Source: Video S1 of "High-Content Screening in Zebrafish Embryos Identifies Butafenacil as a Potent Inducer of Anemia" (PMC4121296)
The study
The authors expose zebrafish embryos to pesticides and other chemicals in 384-well plates, one embryo per well, from 5 to 72 hours post-fertilization (hpf). They then use automated imaging to measure body length, heart rate, arterial circulation, pericardial area and intersegmental vessel area in live embryos.

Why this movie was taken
It is an example of one treated embryo at 72 hpf, exposed to 3.125 µM butafenacil, a herbicide that inhibits protoporphyrinogen oxidase, an enzyme needed to make heme. A companion movie shows an embryo given vehicle only (0.1% DMSO). The line is fli1:egfp (eGFP in vascular endothelial cells), but this movie is greyscale and looks like transmitted light, so no fluorescent marker appears to be shown. In the assay, embryos are anaesthetised with MS-222 and plates are spun to help them lie on one side. Single panel, 32 frames; no clock or scale bar is seen in the frames supplied, and the frame interval and scale are not given.

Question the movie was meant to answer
What do blood circulation and heartbeat look like in a live embryo after this exposure?

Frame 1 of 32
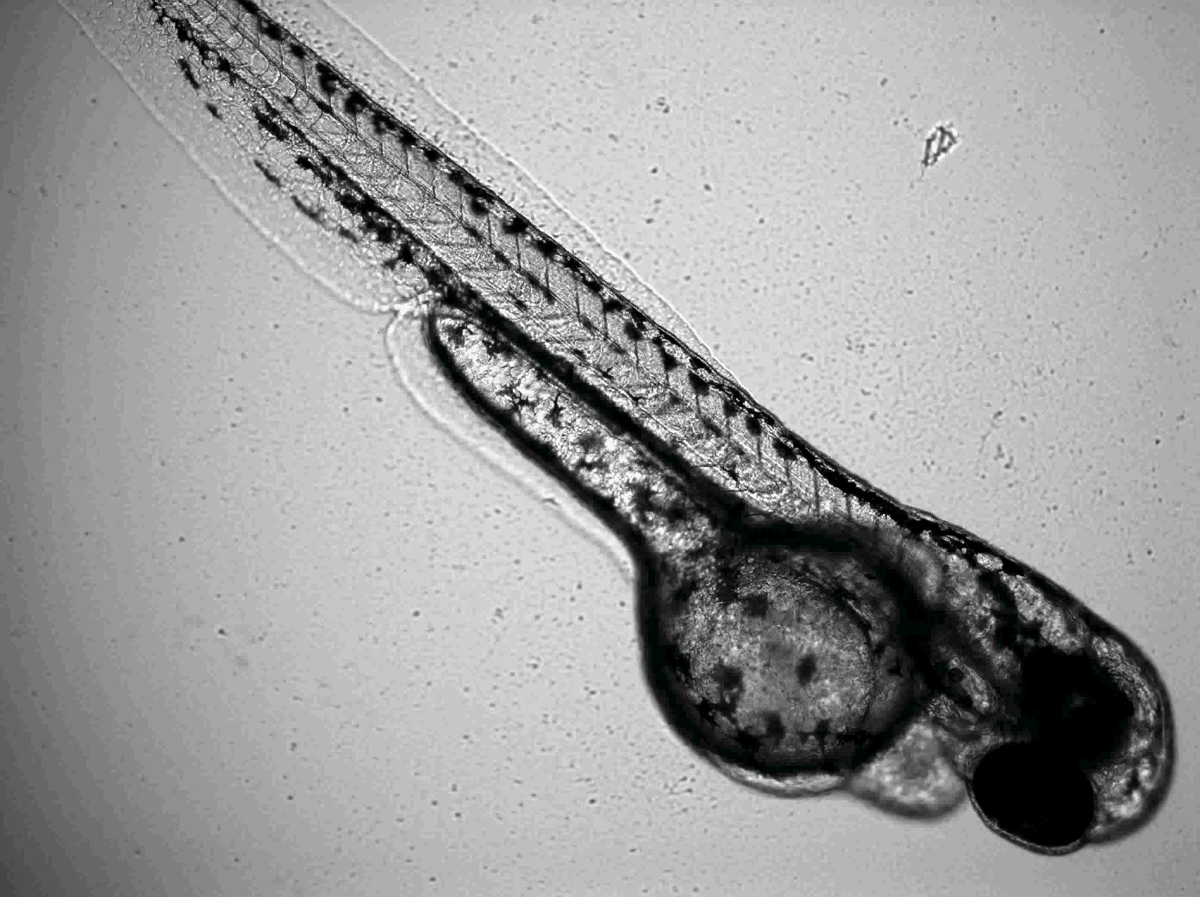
The system is the circulation of a 72 hpf zebrafish: a two-chambered heart, the vessels it feeds, and the red cells that normally fill them. The atrium takes venous blood returning across the yolk, and the ventricle drives it through the aortic arches into the dorsal aorta, intersegmental vessels and caudal vein. Butafenacil blocks protoporphyrinogen oxidase, so erythroid cells should make too little heme for haemoglobin, and precursors that become phototoxic may build up. The movie asks whether the heart still beats and whether blood cells still move. Zebrafish this young get enough oxygen by diffusion to survive even with little functional haemoglobin, so anaemia and heart failure can be separated.

The embryo has built a largely normal body, with a straight trunk, chevron-shaped muscle segments, melanophores and pigmented eyes, so exposure has not halted development. The heart lies in the pericardial sac between yolk and eye, where a greyer central region is probably chamber tissue or lumen. The sac bulges ventrally, which could mean mild fluid accumulation, though the rolled posture, with both eyes visible, may exaggerate it. No dense stream of red cells stands out, but a single greyscale frame cannot establish their absence, their haemoglobin content, or the heartbeat.

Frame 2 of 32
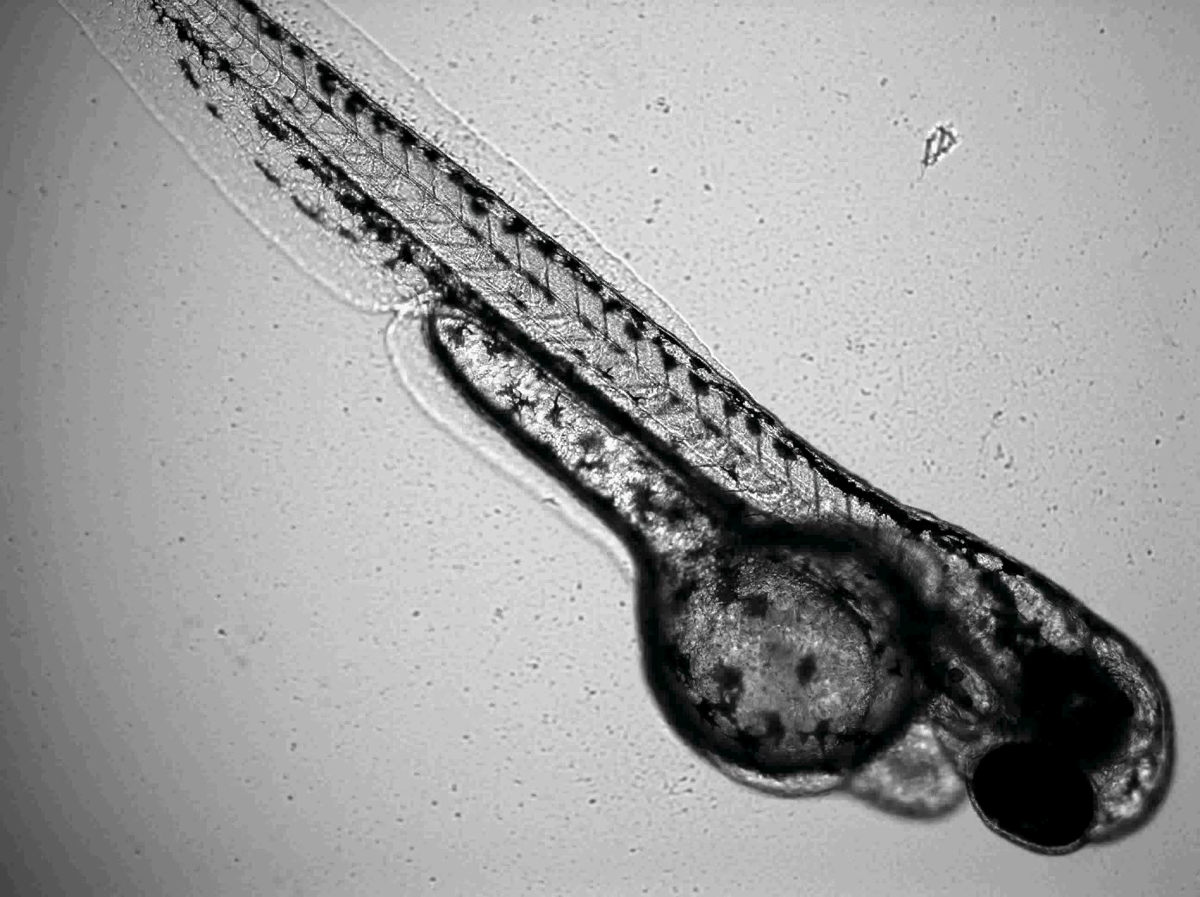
The heart is changing shape inside a still body, so the myocardium is probably contracting despite the block in heme synthesis. Between these two frames the greyer central region, which earlier reached up toward the yolk–head junction, becomes lower and broader, while brighter tissue appears above it. The pericardial wall, yolk, eye and trunk hold their positions, which argues against a body twitch or drift and fits chamber walls moving within the sac. One interval cannot tell atrium from ventricle, filling from emptying, or give a rate.

Cardiomyocytes contract through calcium-triggered actin–myosin cycling, which needs ATP but not haemoglobin. Their mitochondria do need heme for cytochromes, so the remaining or maternally supplied heme is probably enough at this stage.

The circulation is also carrying cells. About ten small, separate refractile cells lie along the tail stretch of the dorsal aorta, and a group of them moves tailward by roughly three cell widths, which is the normal arterial direction. They are probably primitive erythrocytes, though transmitted light cannot show whether they contain haemoglobin.

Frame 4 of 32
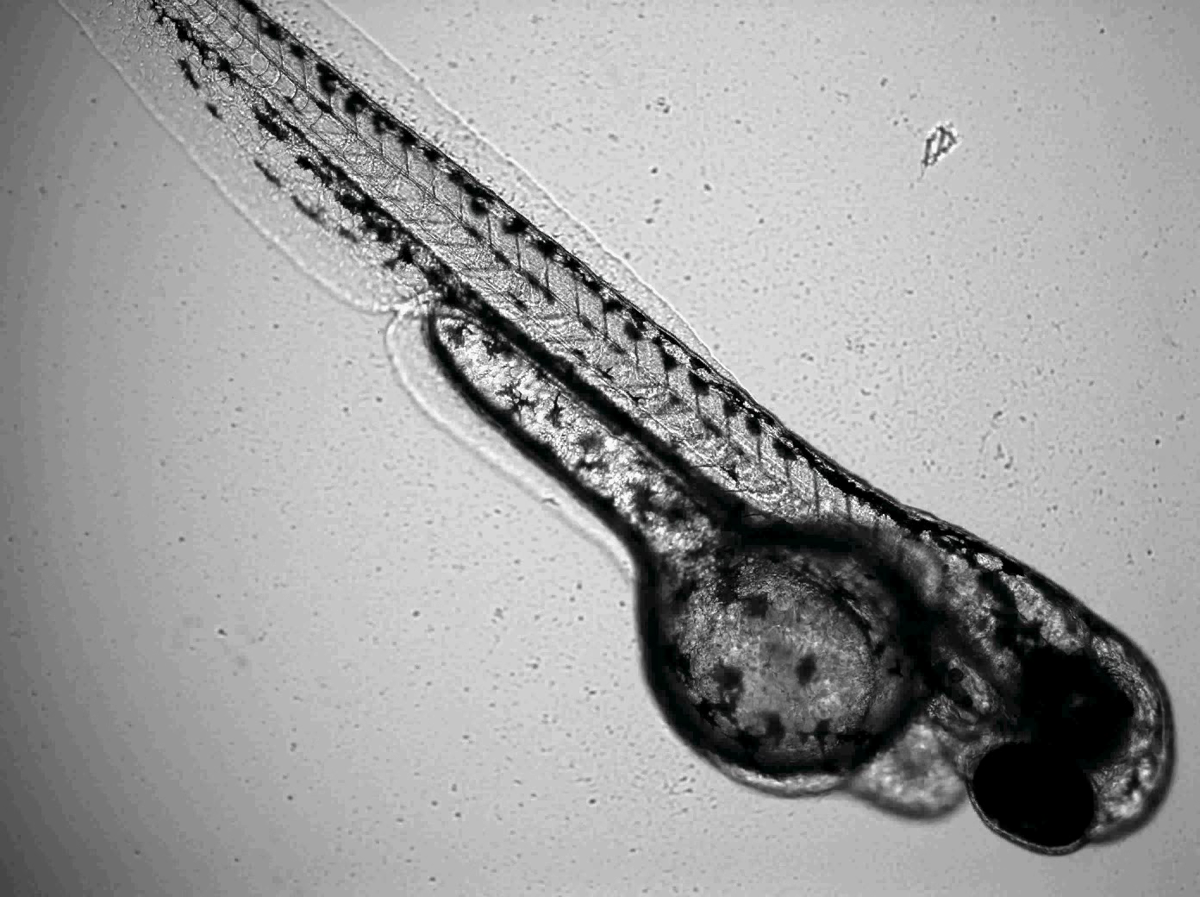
The heart is now changing shape in the opposite direction, as expected if the myocardium is cycling between contraction and relaxation rather than slipping once within its sac. The broad, low grey region first darkens and gains a sharper edge, while the area above it brightens further, and only then contracts to a smaller central patch with a paler grey extension toward the yolk–head junction. The pericardial outline stays nearly fixed throughout.

A steady outline with a rearranging interior fits atrium and ventricle exchanging volume: as one chamber empties, the other fills. That alternation normally comes from pacemaker cells at the venous inlet, with a conduction delay at the atrioventricular canal, but here the chambers cannot yet be told apart, so their order remains a guess.

On the ventral yolk, the granular strip leading to the pericardium changes its grain from frame to frame, so blood cells are probably flowing back to the heart there. Fewer sharp cells can be picked out in the tail aorta than two frames ago, perhaps because faster flow smears them. Circulation is therefore present, though the vessels look sparsely filled.

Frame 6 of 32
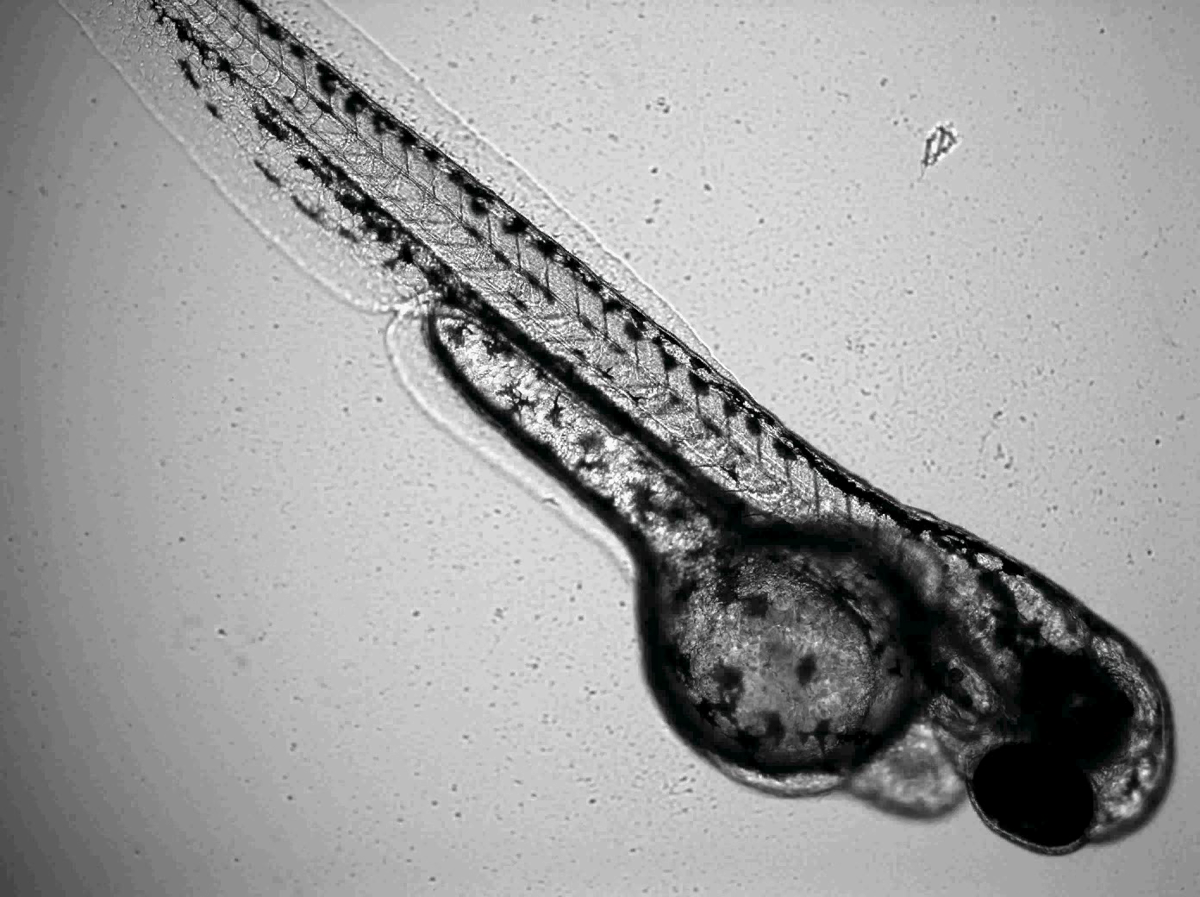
The heart has returned to its broad configuration, so the myocardium is probably repeating a beat rather than settling after a single contraction. The compact dark core of two frames ago has widened into a larger, more even grey area, and bright tissue is again gathered toward the yolk–head junction, much as in frame 2. The recurrence suggests roughly four frames per cycle, but with the frame interval unknown and so few samples per beat, it gives no heart rate.

The widening probably reflects one chamber relaxing and refilling as cardiomyocytes pump calcium back into the sarcoplasmic reticulum and their actin–myosin bridges release. The widened area is darker than its surroundings, which could come from blood filling it, from its walls or from focus, so its tone does not reveal red-cell content.

Separate cells are sharp again in the tail aorta, and several shift tailward by about three cell widths between this frame and the last. The heart is therefore propelling cells, not merely moving its walls, although the cells are far enough apart to be seen singly.

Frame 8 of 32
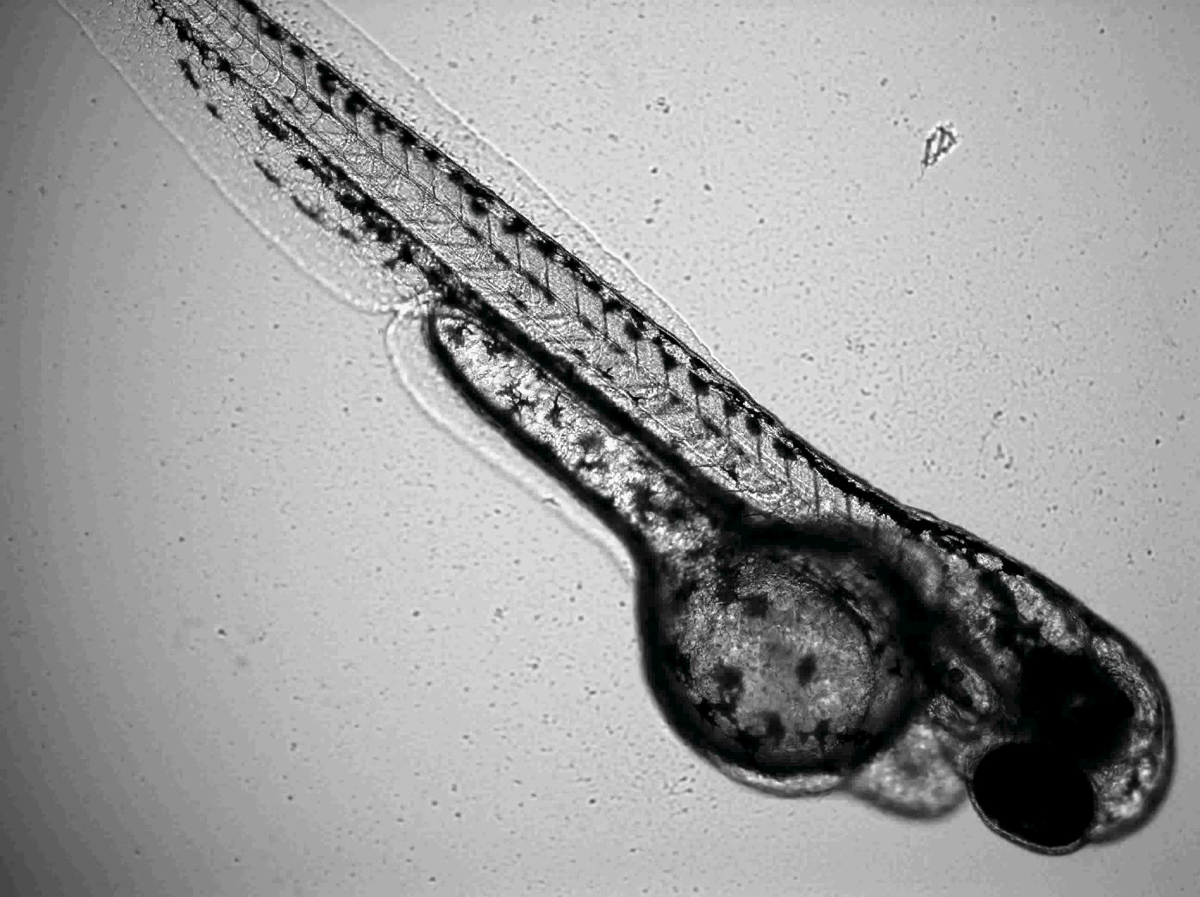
The heart has contracted again, reaching nearly the same compact state as in frame 4, so the myocardium is now repeating both halves of its cycle. The broad grey area first becomes a more concentrated dark patch, then shrinks to a small core with a paler grey extension toward the yolk–head junction, while bright tissue spreads around it. The return after four frames supports the earlier cycle estimate, although sparse sampling of a faster beat could produce the same orderly sequence.

The repetition suggests that pacemaking and calcium-driven contraction persist despite the heme block, but it doesn't show whether rate or output is normal. The shrinking core probably reflects a chamber emptying as its wall shortens and thickens.

The pale strip along the ventral yolk is probably the venous return path, because its grains rearrange from frame to frame as blood cells would when streaming toward the heart. In the tail aorta almost no cell is sharp at this compact phase, as happened at frame 4. The likely reason is that the ventricle is ejecting and the cells move too fast to be caught, which would make the compact phase the time of ventricular systole.

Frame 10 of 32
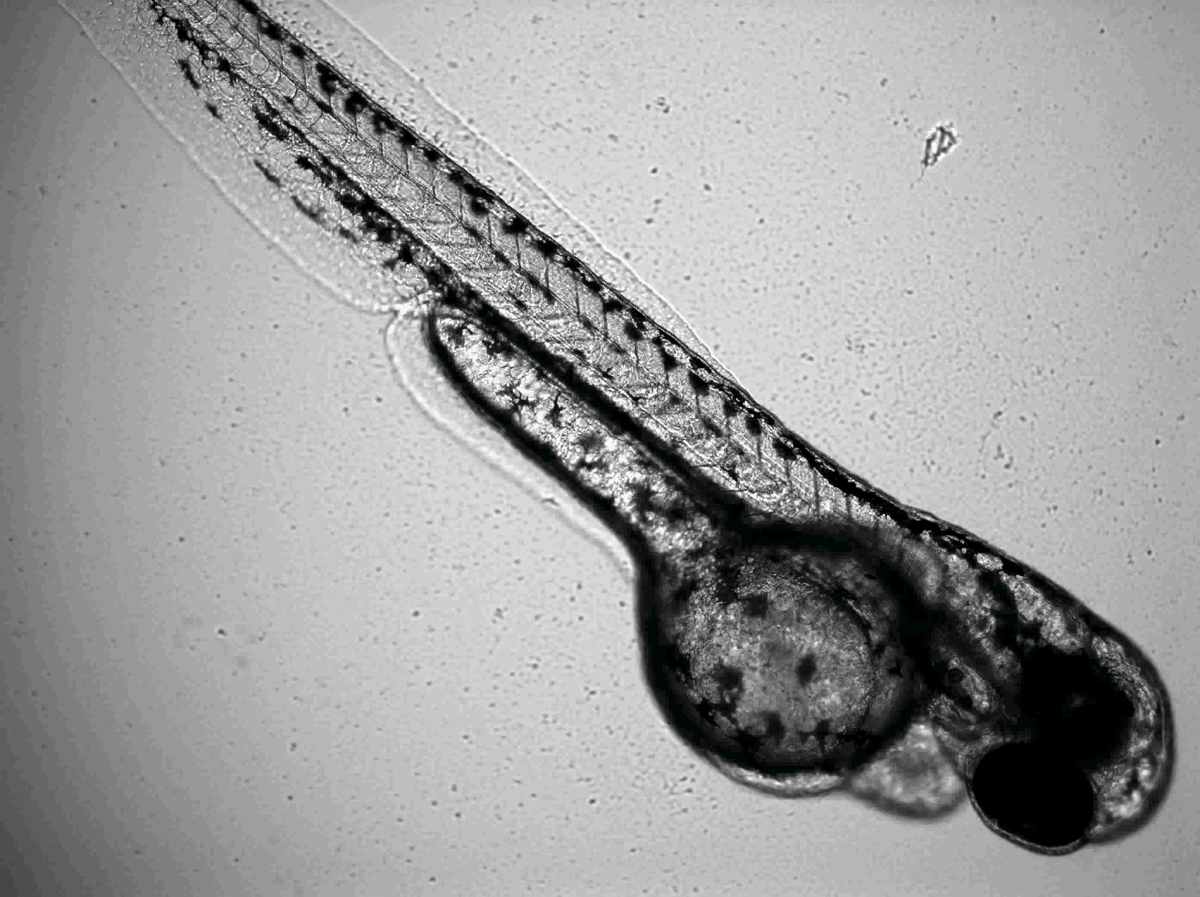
The heart has relaxed and refilled again, reaching the broad configuration seen in frames 2 and 6, so the myocardium is keeping an apparently steady rhythm. The small dark core first spreads, then becomes a wide grey area while bright tissue regathers beneath the yolk–head junction. Tissue between the pericardium and the eye also shifts very slightly, perhaps settling back after the beating heart or its outflow tract nudged it.

Such regular recurrence suggests that pacemaker firing and its spread through coupled cardiomyocytes remain organised, although aliasing could still disguise the true rate. MS-222, which blocks sodium channels, could also slow the heart, so any abnormal rate would need the vehicle control for interpretation.

As the chamber refills, ten or more separate cells become sharp in the tail aorta and move together toward the tail by about three cell widths. They keep their spacing from one frame to the next, as expected for cells carried in slower flow between strokes. The heart is thus delivering blood cells to the tail.

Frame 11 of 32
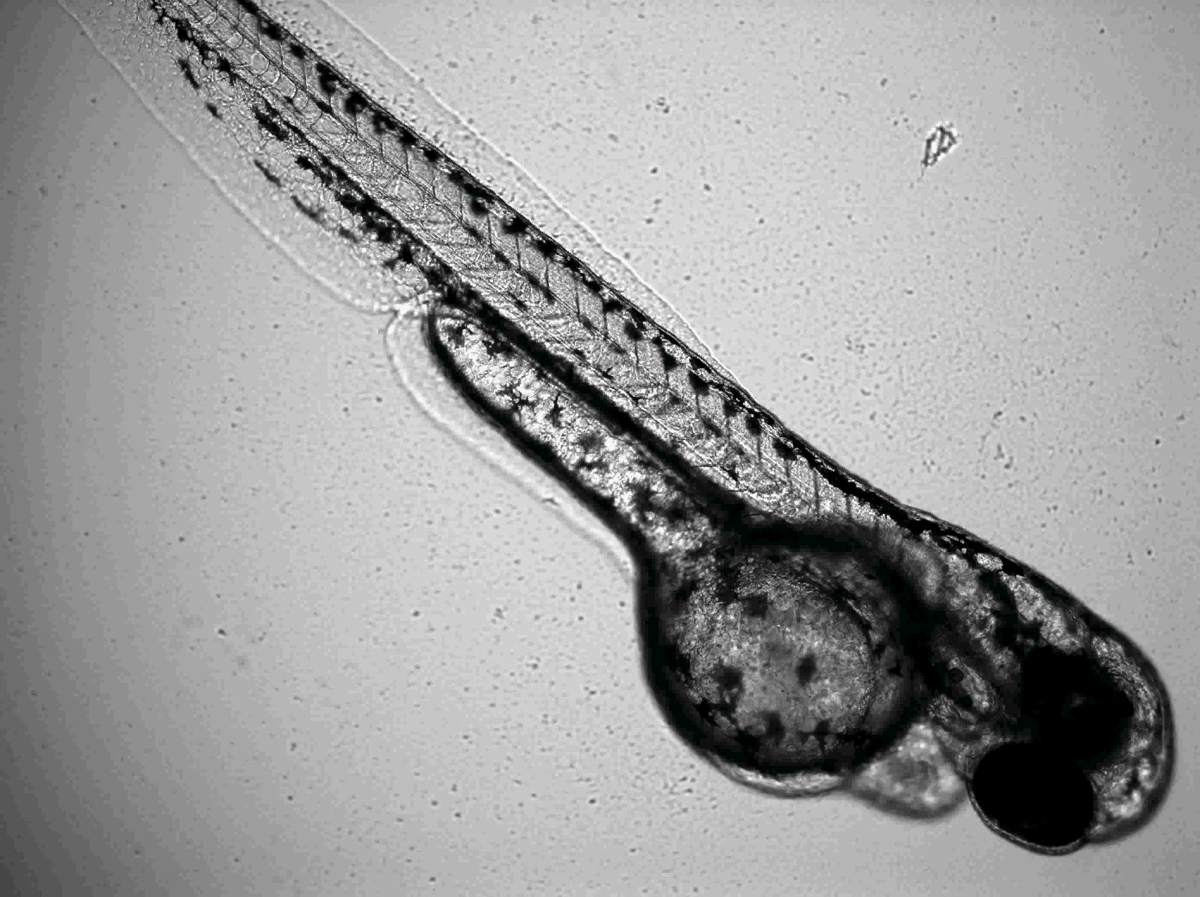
The heart is leaving its relaxed state and starting the next contraction, as it did after frame 6. The broad, diffuse grey area draws into a darker, better-defined patch on the yolk side of the sac, with a curved edge facing the eye, while bright tissue spreads down from the yolk–head junction and brightens near the eye. The pericardial outline and yolk stay still, so the cardiac tissue is moving within its sac.

The sharper edge is probably myocardium shortening and thickening, so that more of the wall is seen edge-on, although rotation of the chamber through focus could sharpen it too. Contraction on one side with paler tissue opening on the other fits blood passing between atrium and ventricle, but the valve is not resolved and the direction remains a guess.

Cells in the tail aorta advance a further three cell widths tailward, while fewer of them remain sharp than one frame earlier. Arterial transport therefore continues into the start of this contraction, and the cells have probably begun to speed up.

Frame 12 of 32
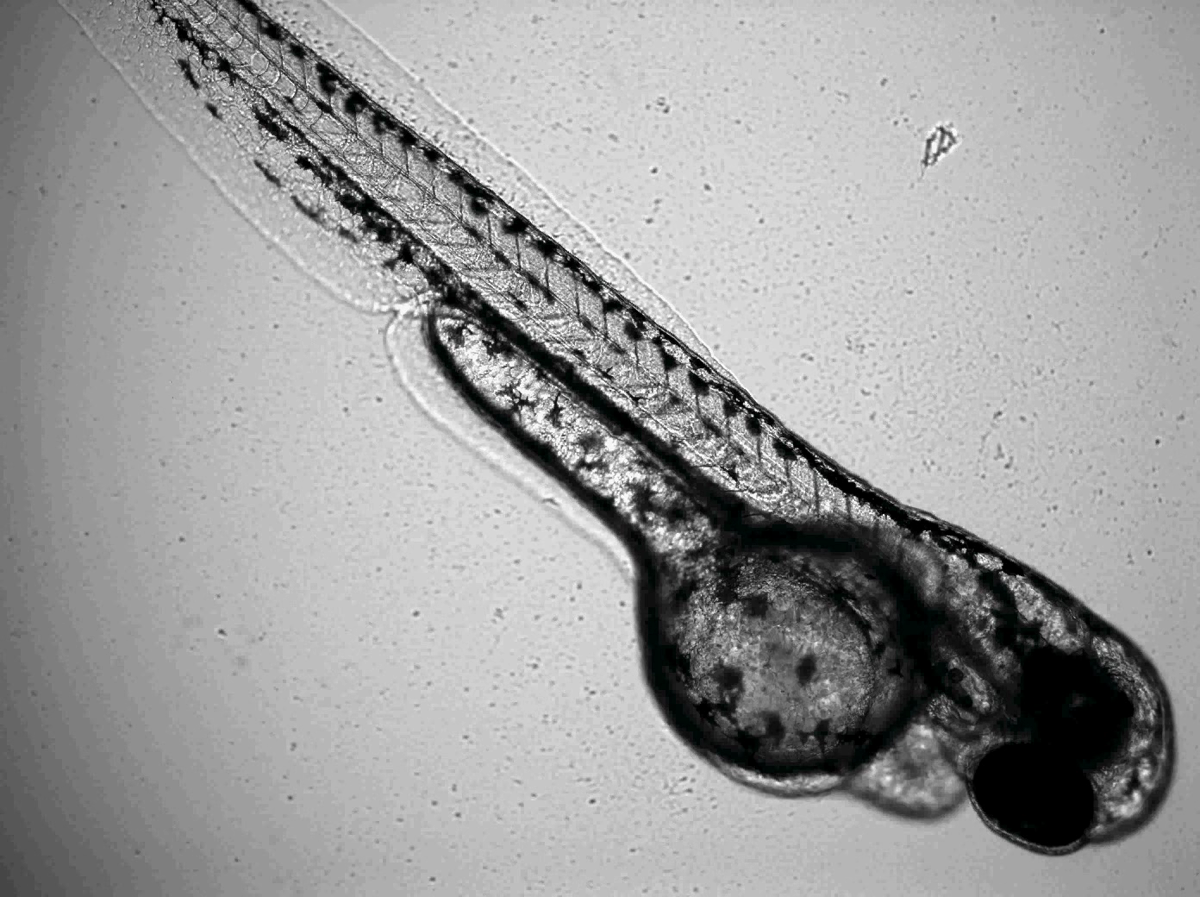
The heart completes this contraction, reaching the compact state seen in frames 4 and 8, so the myocardium has now produced the same phase three times at even spacing. The dark patch on the yolk side shrinks to a small core, bright tissue fills the space it leaves, and a paler grey zone opens toward the yolk–head junction and the eye. This simultaneous loss and gain within a fixed pericardial outline strengthens the case for two chambers exchanging volume, with contraction probably still passing between them in order. No beat appears to be dropped, although undersampling could hide one.

The curved edge facing the eye has faded as the core shrinks. That weakens my frame 11 reading of thickening myocardium, because a shortened wall should remain distinct at peak contraction; rotation through focus is at least as likely.

Only one sharp cell remains in the tail aorta, down from about a dozen at the broad phase, as also happened in frames 4 and 8. A fast pulse that smears moving cells explains this best. Its timing suggests that the shrinking grey chamber is the ventricle and that the zone opening above it is the atrium filling, though the outflow itself is not resolved.

